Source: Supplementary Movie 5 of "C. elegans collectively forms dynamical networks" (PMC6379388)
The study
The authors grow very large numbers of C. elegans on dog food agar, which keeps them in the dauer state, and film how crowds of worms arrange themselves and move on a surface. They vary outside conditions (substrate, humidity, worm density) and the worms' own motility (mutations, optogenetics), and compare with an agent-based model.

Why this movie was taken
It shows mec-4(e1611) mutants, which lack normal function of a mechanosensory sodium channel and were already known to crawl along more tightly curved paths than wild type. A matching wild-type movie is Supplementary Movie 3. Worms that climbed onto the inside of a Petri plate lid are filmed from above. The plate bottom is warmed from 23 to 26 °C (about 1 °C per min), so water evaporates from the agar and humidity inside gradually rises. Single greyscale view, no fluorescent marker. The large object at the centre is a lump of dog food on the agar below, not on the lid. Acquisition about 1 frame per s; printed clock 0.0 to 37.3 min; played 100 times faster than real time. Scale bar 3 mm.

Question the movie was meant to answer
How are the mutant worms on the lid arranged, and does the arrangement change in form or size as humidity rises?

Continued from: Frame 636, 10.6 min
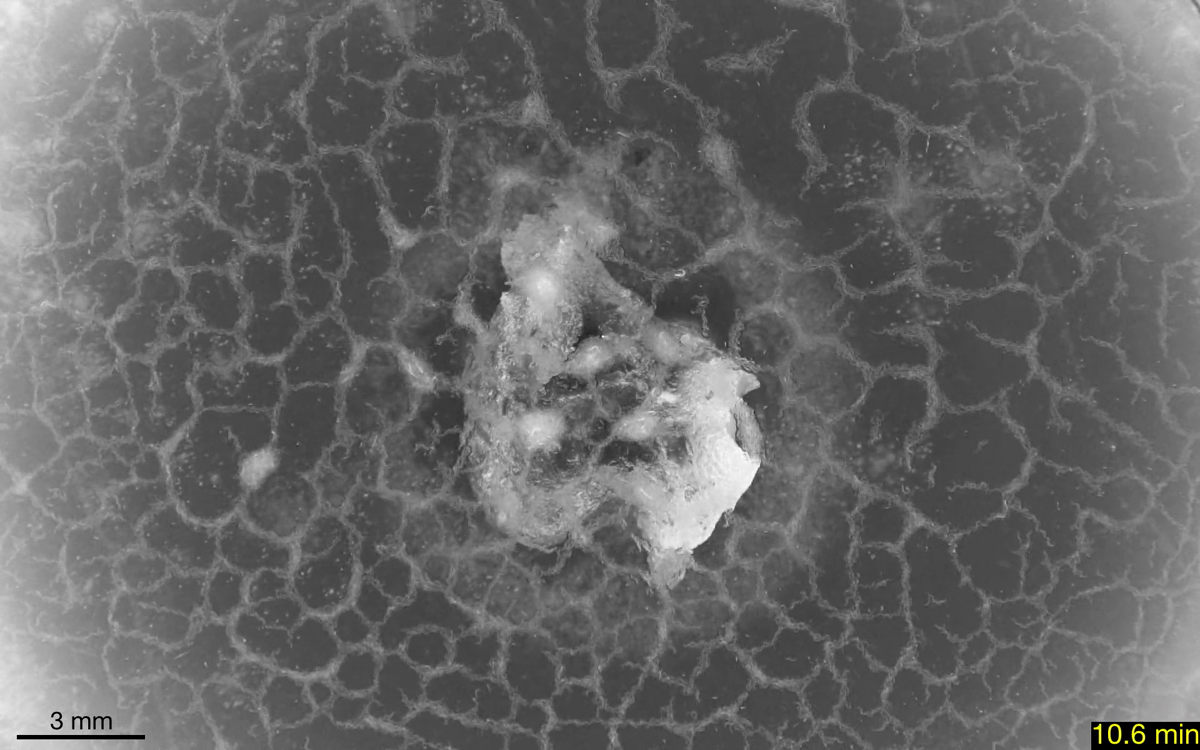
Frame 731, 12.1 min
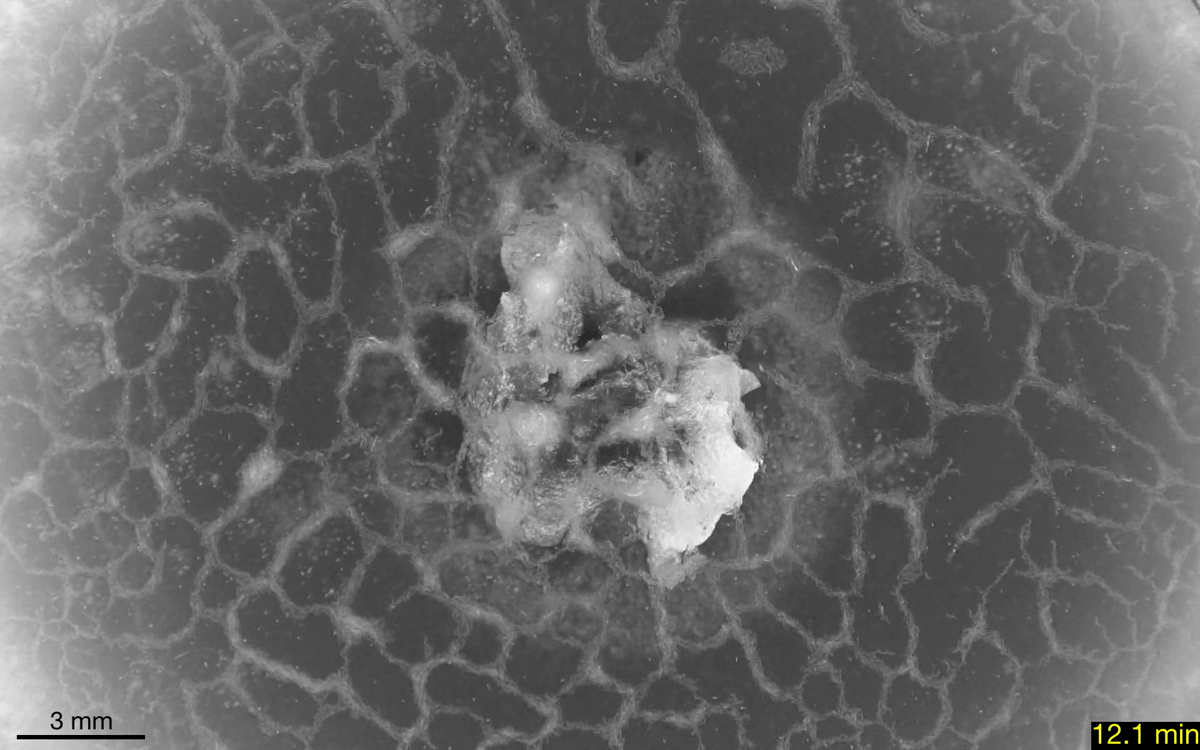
The mutants keep coarsening the network, and the lagging region is catching up. Worms now enclose many compartments about 1.5–2.3 mm across to the left of the food and about 1.3–1.7 mm below it. Thin partitions between neighbours become free-ending spurs and then disappear, while the remaining bundles thicken, so worms are probably being regathered from broken walls into surviving ones.

The detached island above the food gives a clearer sign of cohesion. Its ragged branches draw in over the interval, leaving a compact oval about 1.5 mm long that covers much the same area, so the worms are gathered rather than lost. With no bundles pulling on it, this contraction suggests that the worms' mutual attraction acts like an effective surface tension. To the right of the food, more thick bundles end freely and adjoining compartments open into one another, so the form is becoming a partly open network there.

The clump at the food's left edge is now fully spread into a thick arched wall. The one farther left fades and elongates at a junction, and blobs within the central gap draw out into bands, so even long-lived piles are reshaping.

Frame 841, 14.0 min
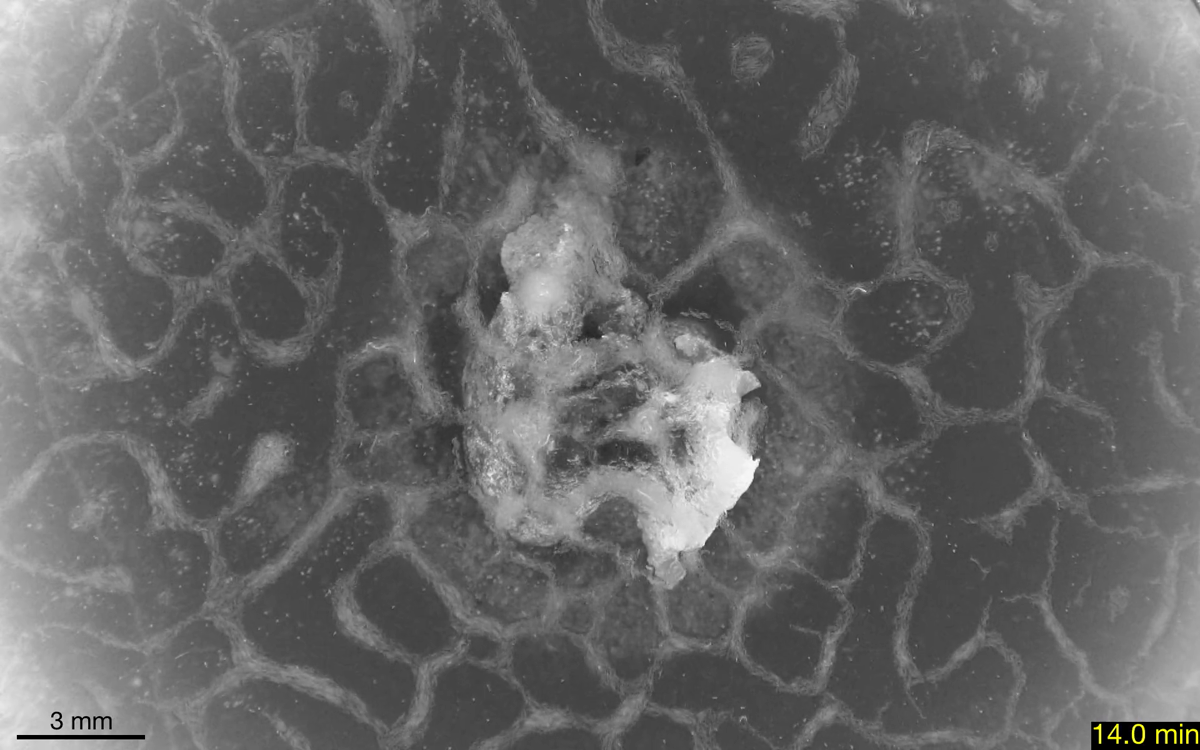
The mutants keep coarsening their crowd, and to the left of and above the food it is changing form, from a closed mesh to an open network of thick bundles with free ends. Walls break and their remnants are drawn into neighbouring bundles. To the left of the food, a compartment loses the strand tethering its lower edge, then rounds into a smooth, thick U, opening a gap about 3–4 mm across. Bundles are now roughly 0.4–0.7 mm wide, with lengthwise streaks that suggest many aligned worms. Stronger capillary cohesion could favour this by holding worms in bundles and giving their edges an effective tension.

The detached island above the food rounds further, to about 1 mm, supporting that idea. Near it, a broken bundle shortens into a thick, almost isolated band. The clump farther left loses its upper strand and ends as a compact teardrop, so its earlier fading was not dispersal. Compartments bordering the food remain smaller.

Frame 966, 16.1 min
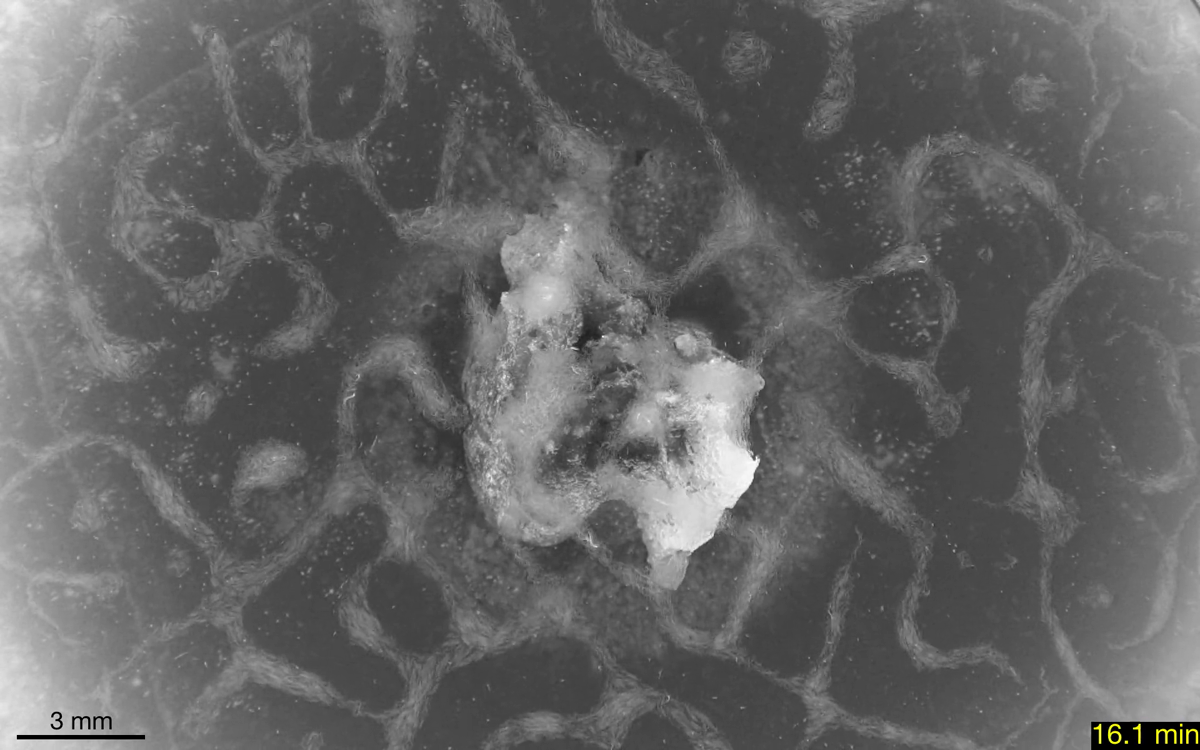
The mutants are now opening the network around the food as well, where compartments had stayed small. The wall along the food's upper left breaks early in the interval, and its upper remnant draws up into a thick bundle. Below the food, several small compartments lose their partitions and merge. To the right, a tether to the long outer bundle breaks, leaving a blunt, thick end beside a wide gap. Breaks take tens of seconds, while the freed bundles thicken and smooth over the following minute or so, as expected if cohesion keeps recruiting the worms from broken walls.

Many bundles are now about 0.6–0.9 mm wide and end as rounded hooks, so the crowd is increasingly a set of branched, partly separate pieces. The island above the food stays about 1 mm wide, suggesting it has reached a compact shape. The teardrop clump instead spreads into a broad oval, perhaps a pile flattening on the lid. A few closed loops survive, so opening is incomplete.

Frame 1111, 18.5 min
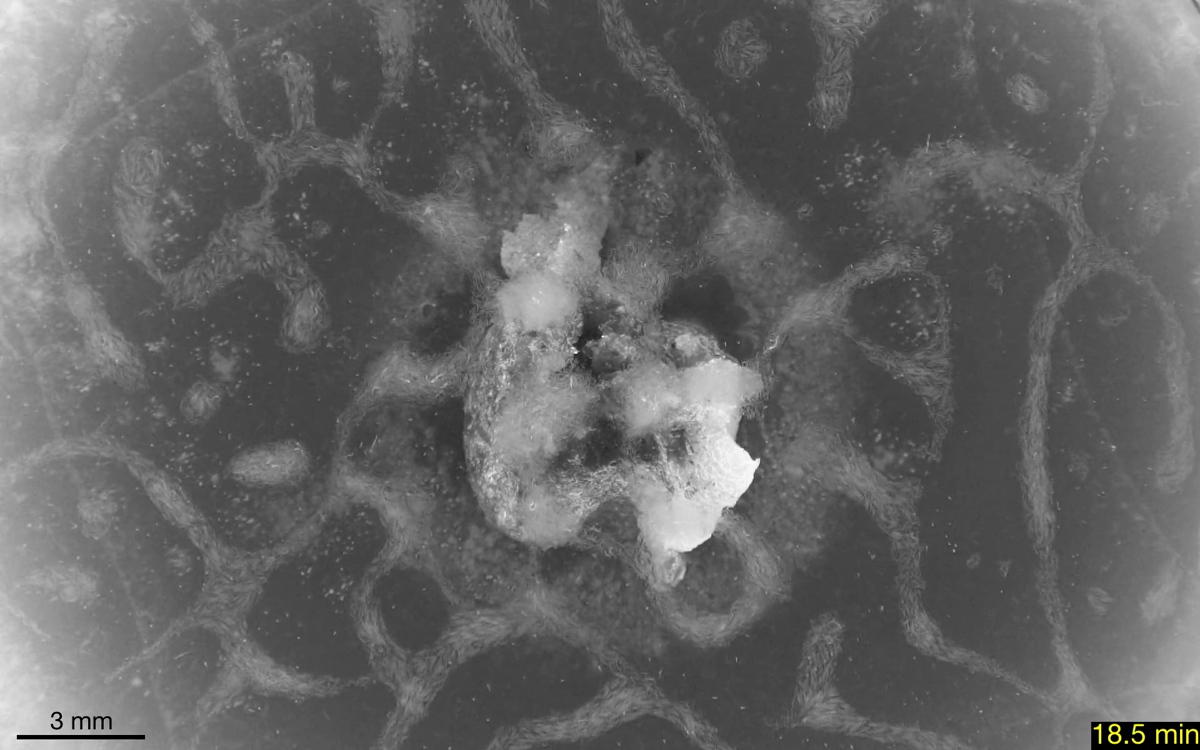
The mutants now exchange connections more slowly: many outer bundles can be matched across these 2.4 minutes, whereas early strands were replaced within about one. Worms still crawl inside the bundles, so stronger cohesion probably slows the network by keeping them there rather than by stopping them.

Cohesion also continues to smooth the pieces. Below the food, a V-shaped junction rounds into a thick U as its tether breaks within about a minute; beyond that break, a pointed branch draws back into a short, blunt one. The long outer bundle to the right loses its kinks, and the arch above it detaches from the loop nearer the food.

Opening is not one-way, however. A free end right of the food extends and meets the long bundle by the end, while other branches join that bundle's upper part. Crawling worms probably still extend bundle tips. Islands stay compact, so the crowd remains a mix of branches, islands and a few loops.

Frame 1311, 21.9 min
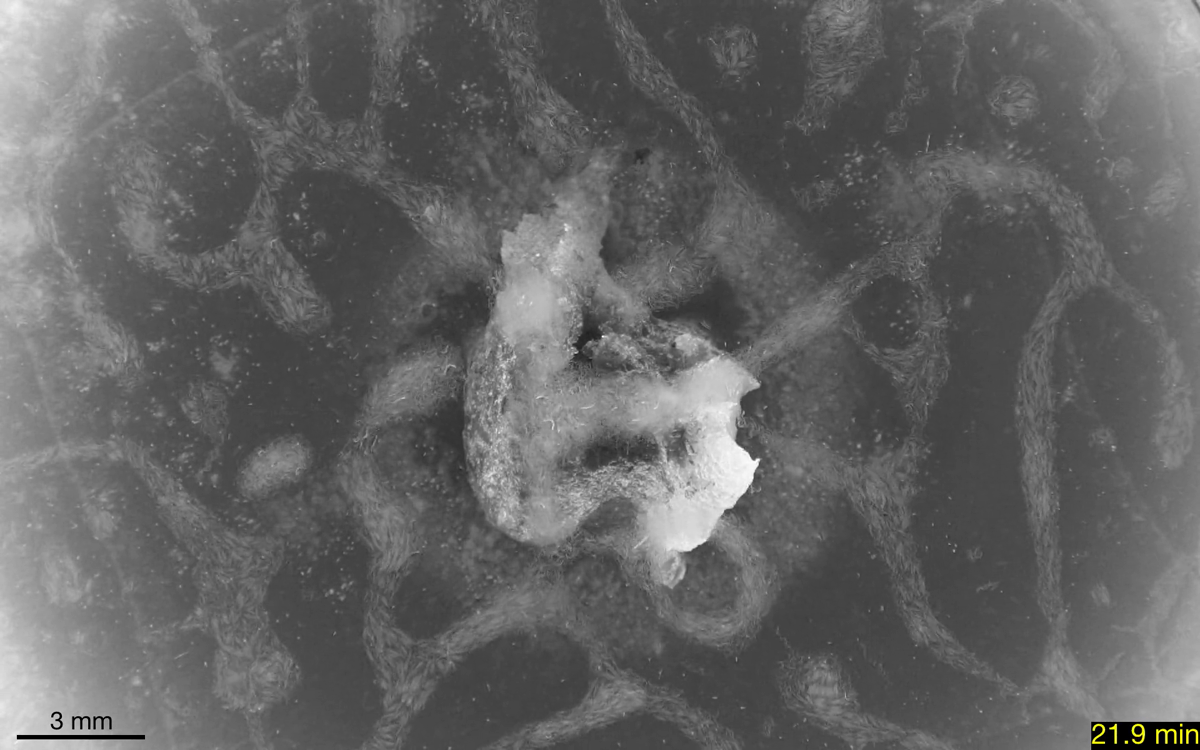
The mutants keep gathering into fewer, broader bundles, but crawling worms also rebuild links, so the crowd is not simply falling apart. Left of and below the food, the branched junction loses its strand toward the food and its lower arms draw in, leaving one thick bundle with a blunt end about 1.5 mm wide. The closed loop nearby opens, and the stub farther right shortens and widens. Above the food, a free-ending bundle swells to nearly 2 mm. Cohesion probably retains worms from broken branches in these pieces.

To the upper right, the outer bundle loses its tie toward the lid's edge, and its kinked junction smooths into an arch, as effective line tension would predict. Meanwhile, the loop beside the food reconnects with that arch and gains a link to the bundle below. Worms also join two masses into a broad band across the central gap within about a minute, and this band persists. Crawling therefore still competes with cohesion, while most outer bundles remain recognizable over 3.4 minutes.

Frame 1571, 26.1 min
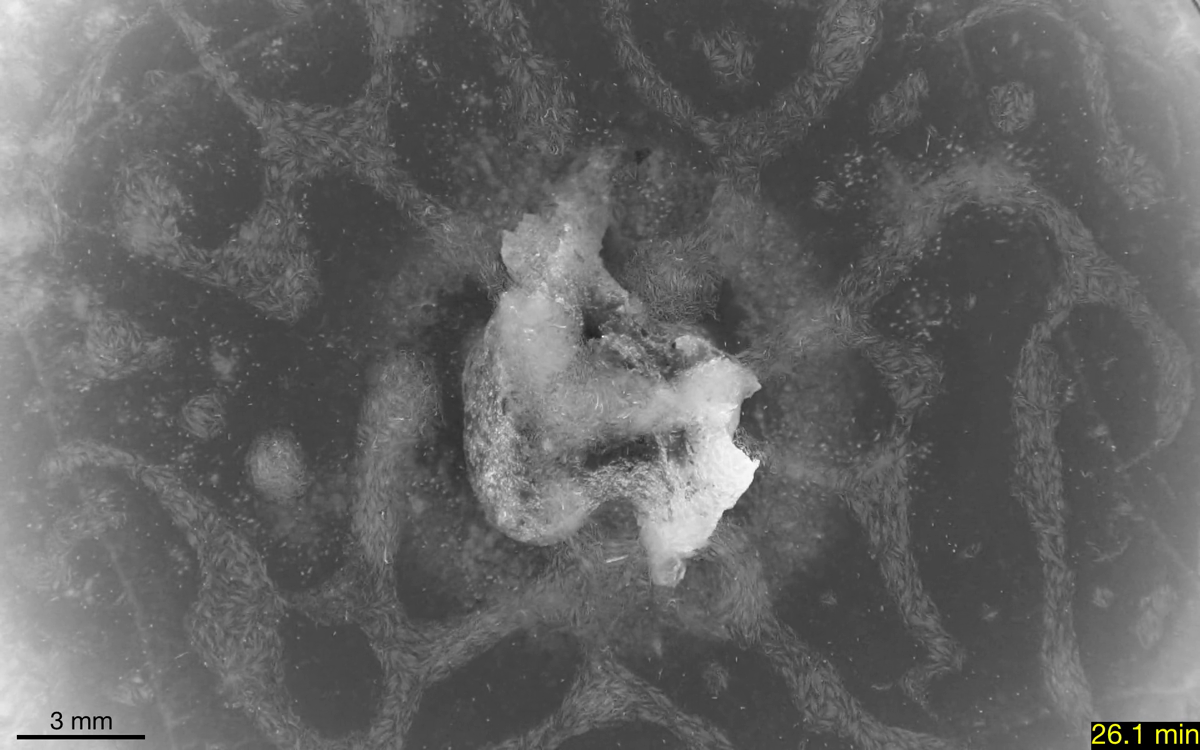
The mutants now lose and rebuild connections at similar rates, so the crowd is no longer simply opening up. Breaks continue to the right: the lower branch loses its tie to the long outer bundle by about 24 min and draws back into a short hook, and a wall of the small loop opens into the neighbouring wide gap. Above the food, however, a free-ending mass reaches the adjacent bundle within about 1.5 min, and the junction smooths into a lasting U. Below, the clump joins the ring, which becomes part of a continuous, oblique bundle. The broad lower-left piece also regains links to its neighbours.

Cohesion still shapes these pieces: left of the food, a bent band straightens into a blunt-ended bundle roughly 1.5 mm wide. Crawling worms probably carry flexible bundle tips into contact, after which capillary attraction keeps them joined. Gap size changes little, so coarsening may be slowing, perhaps because humidity is levelling off or pieces meet less often.

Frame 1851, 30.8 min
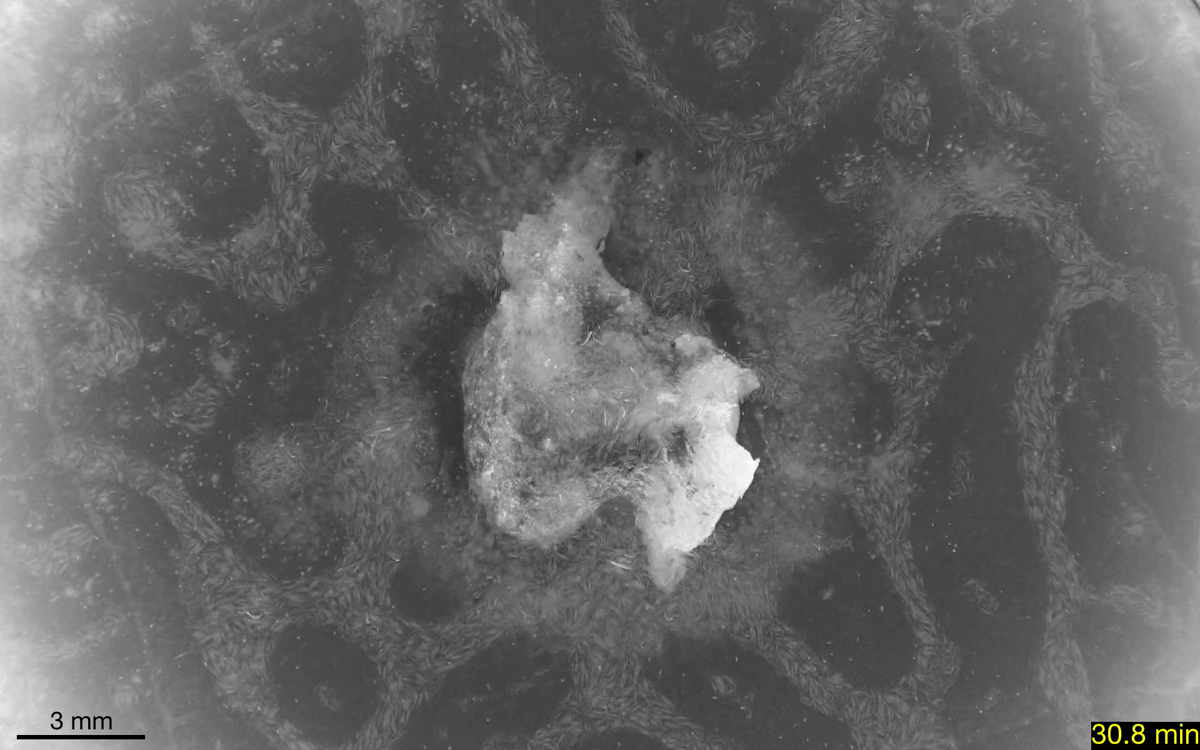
The mutants now spread and fuse around the food, so the rounded, separate pieces give way locally to a broad, loose sheet, while thick bundles remain farther out. Left of the food, the blunt-ended band widens progressively. By about 28.5 min it touches the round clump beside it, which then flattens and loses its compact outline. Worms in the band also lose much of their shared lengthwise alignment, and the sheet below the food broadens, narrowing the gap between them.

Line tension alone would not produce this spreading. Piles may be flattening into a single layer, worms may be arriving from the food, or a thicker water film may be weakening capillary pull. Condensation may also soften bundle edges, but individual worms stay visible.

Fusion continues outward: the lower right branch joins the oblique bundle, closing a compartment about 3 mm wide, and the upper right island appears to join a blunt branch. The outer right loop, however, breaks and shortens. My suggestion that reorganization was slowing therefore fails near the food, although the outer gaps stay large.

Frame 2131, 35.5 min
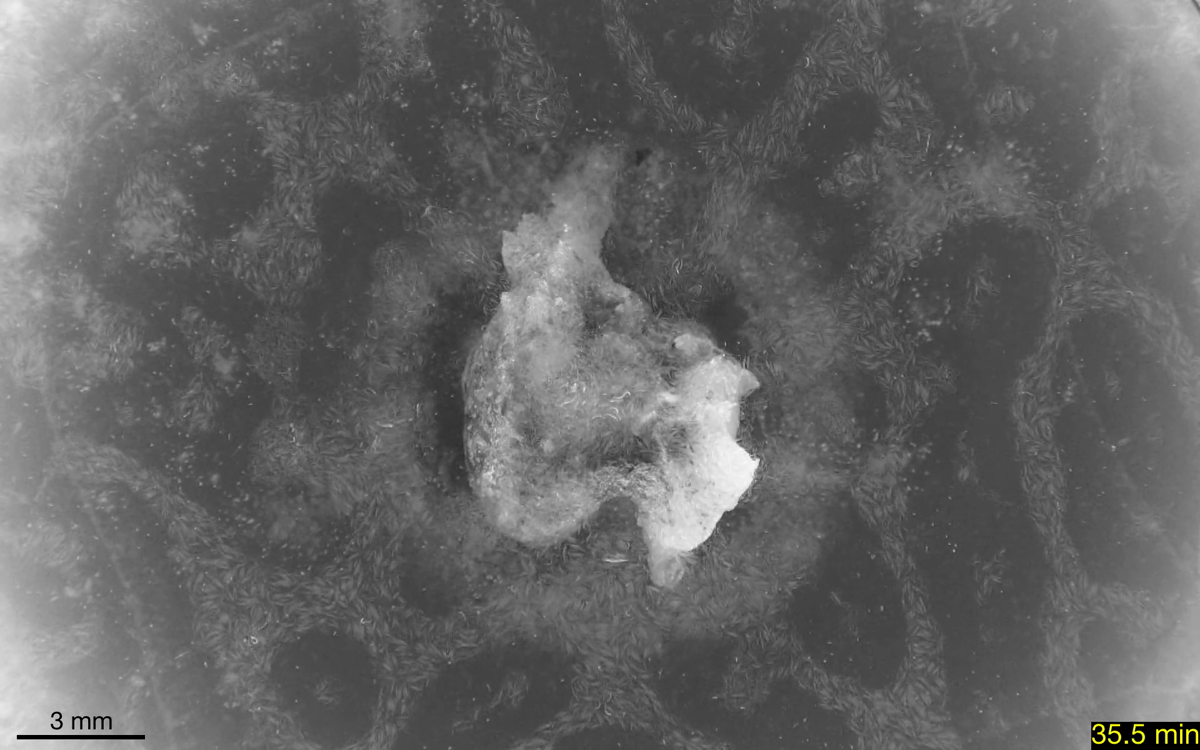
The mutants near the food keep spreading into a loose sheet, and some outer bundles now loosen as well. Worms left of and below the food lie in mixed orientations, and over these minutes they gradually fill much of the gap between the sheet and the lower-left bundle, whose edge blurs into it. The arch right of the food also loses its dense, smooth margin. A thicker water film could explain this by reducing the meniscus pull between neighbours, but fewer overlapping worms or condensation blurring the edges could look similar.

Cohesion has not disappeared. The hooked bundle to the upper left thins and breaks along its lower curve by about 33 min, and its outer end stays gathered as a rounded clump. To the upper right, a former island merges with the neighbouring bundle and helps enclose a new gap. The long right bundle persists and the closed lower-right compartment stays about 3 mm wide, so spreading is uneven: the crowd is now a mixture of sheet, bundles and clumps rather than the original fine mesh.

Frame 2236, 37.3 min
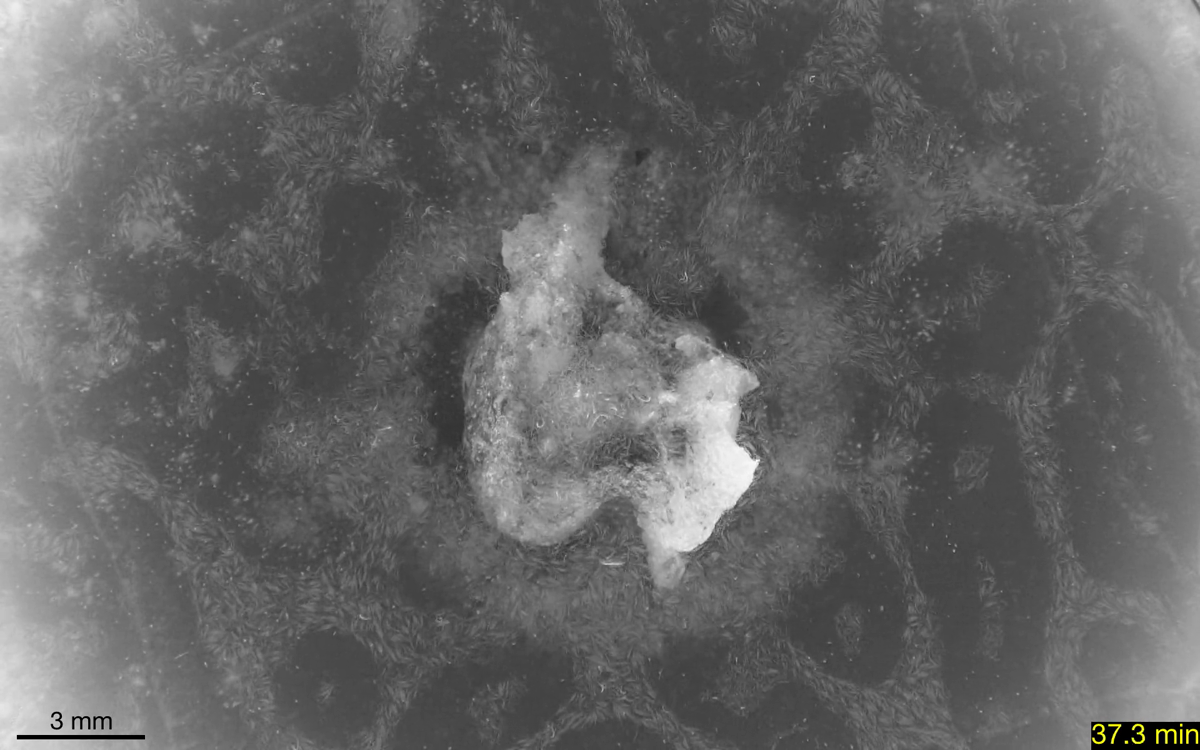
The mutants still mix loose sheet with bundled network, and crawling worms keep making links. The clearest change is to the right of the food, where a loose band of worms grows across to the long outer bundle within little more than a minute, dividing the wide gap in two. The small clusters already inside the gaps there, including one in the closed lower-right compartment, become larger or denser, so they are probably collecting stray worms by capillary force. The movie does not show where those worms come from.

The sheet beside and below the food stays broad and disordered but barely advances, and a worm-poor patch survives within it. Farther left, the weakened bundles now look more like loose patches.

Overall, the crowd kept a fine mesh for the first few minutes, coarsened into thick bundles, then partly spread. Both form and size therefore change as humidity should be rising, but local film thickness and worm number remain unmeasured, and mec-4's role needs the wild-type comparison.

